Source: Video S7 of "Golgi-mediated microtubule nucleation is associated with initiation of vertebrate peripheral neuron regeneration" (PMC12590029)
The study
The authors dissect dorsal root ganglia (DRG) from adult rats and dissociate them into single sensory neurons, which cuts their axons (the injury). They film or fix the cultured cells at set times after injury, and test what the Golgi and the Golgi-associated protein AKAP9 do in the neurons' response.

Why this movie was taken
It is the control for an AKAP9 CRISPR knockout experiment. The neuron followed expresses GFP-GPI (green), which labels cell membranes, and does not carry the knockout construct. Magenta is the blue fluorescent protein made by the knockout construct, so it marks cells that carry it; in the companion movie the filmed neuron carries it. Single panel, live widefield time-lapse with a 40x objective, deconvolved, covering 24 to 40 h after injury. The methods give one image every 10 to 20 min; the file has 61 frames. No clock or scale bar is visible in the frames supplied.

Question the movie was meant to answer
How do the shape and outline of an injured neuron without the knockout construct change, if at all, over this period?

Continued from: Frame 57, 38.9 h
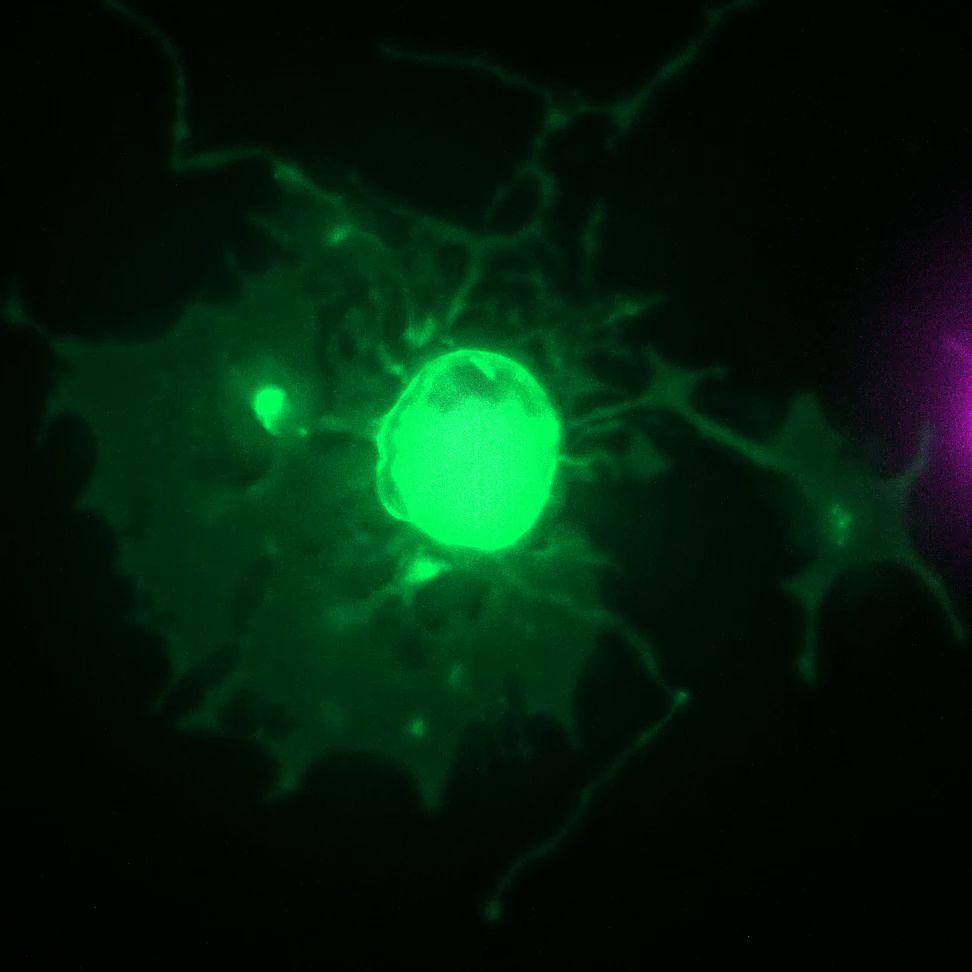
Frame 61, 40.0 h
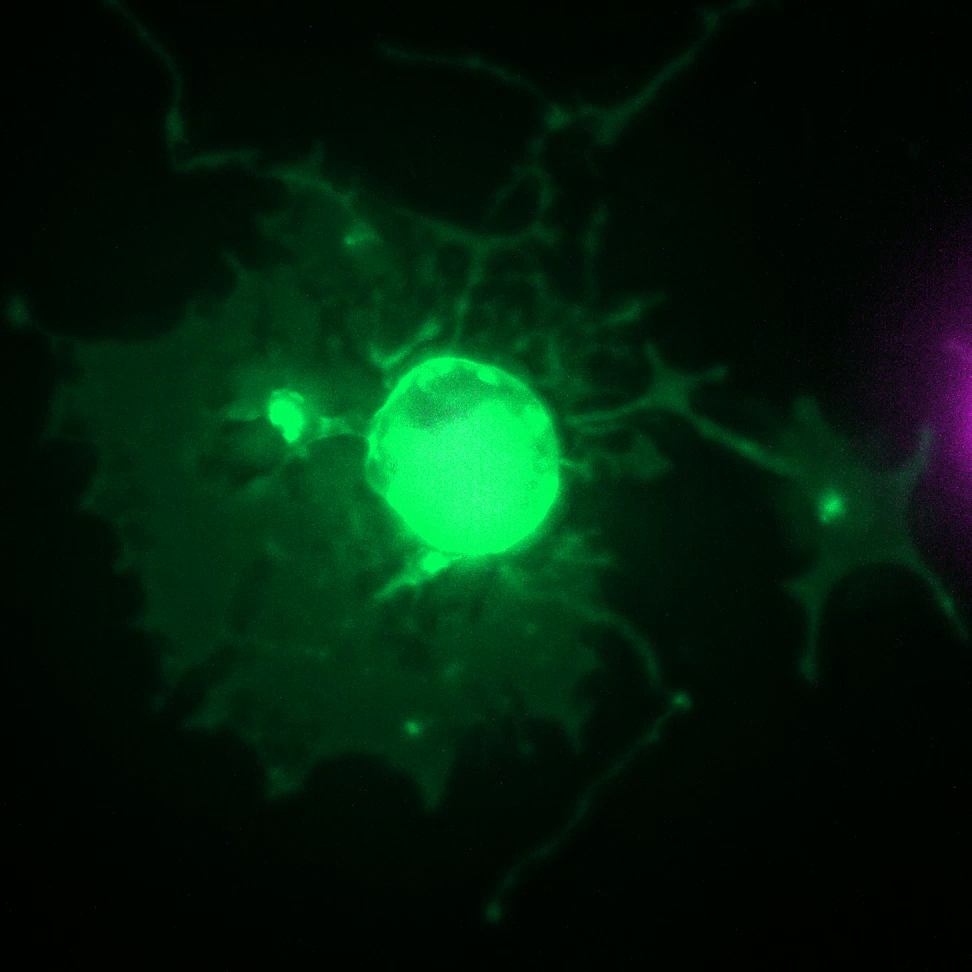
The neuron ends the movie still remodelling, with its cell body linked to the spread skirt rather than freed from it. The angular bulge facing the first sheet smooths by 39.5 h, while the tether there thickens into a bridge reaching that sheet's GFP-GPI cluster. The cluster and the cell body draw closer together, so the thinning tether was not a lasting release. Tension or membrane flow along the bridge could explain this.

The lower cluster joins the cell body margin by 39.5 h, but now mainly because the body moves to meet it as well, so this last step is weak evidence for transport. The growth cone's puncta regroup into one bright focus by 39.2 h, so such foci are reversible.

The dim patches multiply near the first sheet's margin and in the lower sheet. The slit and outer notch between the sheets dim and narrow but are still there at 40.0 h, and the upper sheet adds a spike. The area of sheets and cell body grows only about 1% more, and the visible lower neurite tip stays put. From 24.8 h this neuron without the construct enlarged that area about 1.8-fold while repeatedly reshaping its outline, and it stayed multipolar; AKAP9's role requires the knockout comparison.

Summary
An injured sensory neuron regrows by supplying membrane through its secretory and recycling pathways. Actin assembly extends its edges, while adhesions and actomyosin tension hold or pull them back; these forces are inferred here. GFP-GPI shows only the membrane. The neuron already had sheets, a process and fine neurites at 24.0 h, clear once the substrate was in focus by 24.8 h. From then to 40.0 h the sheets and cell body together covered about 1.8 times more area, growing most between 26 and 30.4 h and pausing near 30.4–32.5 h. Within this net spread, edges advanced and withdrew. The process opposite the growth cone lengthened after 29.6 h, retracted between 30.7 and 31.2 h, and left a thread along which the sheet regrew by about 35.7 h. The long neurites brightened three- to fivefold, mostly from 28.5 to 30.4 h, probably as labelled membrane reached them. From about 28 h the cell body moved steadily toward the sheets; a membrane cone facing one of them sharpened by 34.4 h, then blunted after 37 h, and a bridge formed. The clefts between sheets narrowed. The growth cone advanced early, then mostly held its place.

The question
The neuron without the construct changed its outline throughout: it spread steadily overall, but through irregular local advances and retreats. Separate, pointed sheets at 28.3 and 32.5 h became a broader skirt with many shallow points by 40.0 h. Its sheets lie mainly on one side and its processes on several, so it stayed asymmetric and multipolar without visibly settling on one axon. The movie answers the question clearly for this neuron, and partly for such neurons in general, because it follows one cell. The first frame is a poor baseline because the sheets were out of focus. Some sheets or neurites could belong to neighbours. In another movie of this study, a neuron carrying a marked construct stays round with only short processes, in line with a real difference, but in a further movie a neuron without the marker loses its broad sheets and becomes a set of long branched neurites, so a spread skirt is not the rule. Whether AKAP9 matters needs more cells.

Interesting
First, compact GFP-GPI foci, present in the first and lower sheets from early on, in the growth cone by about 26–27 h and in the upper sheet by 31.7 h, gather, split and move. They may be recycling endosomes or Golgi-derived carriers; new GPI-anchored cargo passes through Golgi-associated recycling endosomes in other cells (PMC7202783). I am moderately sure they are mobile membrane, but unsure which; a flat neighbouring cell's own Golgi is also possible. Rab11 and Golgi markers, glial markers and nocodazole would test this.

Second, the cell body moves by about half its diameter from 26.4 to 40.0 h while distant neurites stay put, so stage drift does not explain it. The probable nucleus ends nearer the upper neurites. Sheet traction may pull the body and rotate its contents. I am confident of the movement, less of the cause; a nuclear dye, traction microscopy and blebbistatin would test it.

Third, the sheets remodel while the lower neurite's tip stays fixed from 32.5 to 40.0 h; the upper neurites leave the field, so their growth is unknown. Different adhesion or microtubule states could separate the two. Paxillin and EB3 imaging in a wider field could explain it.

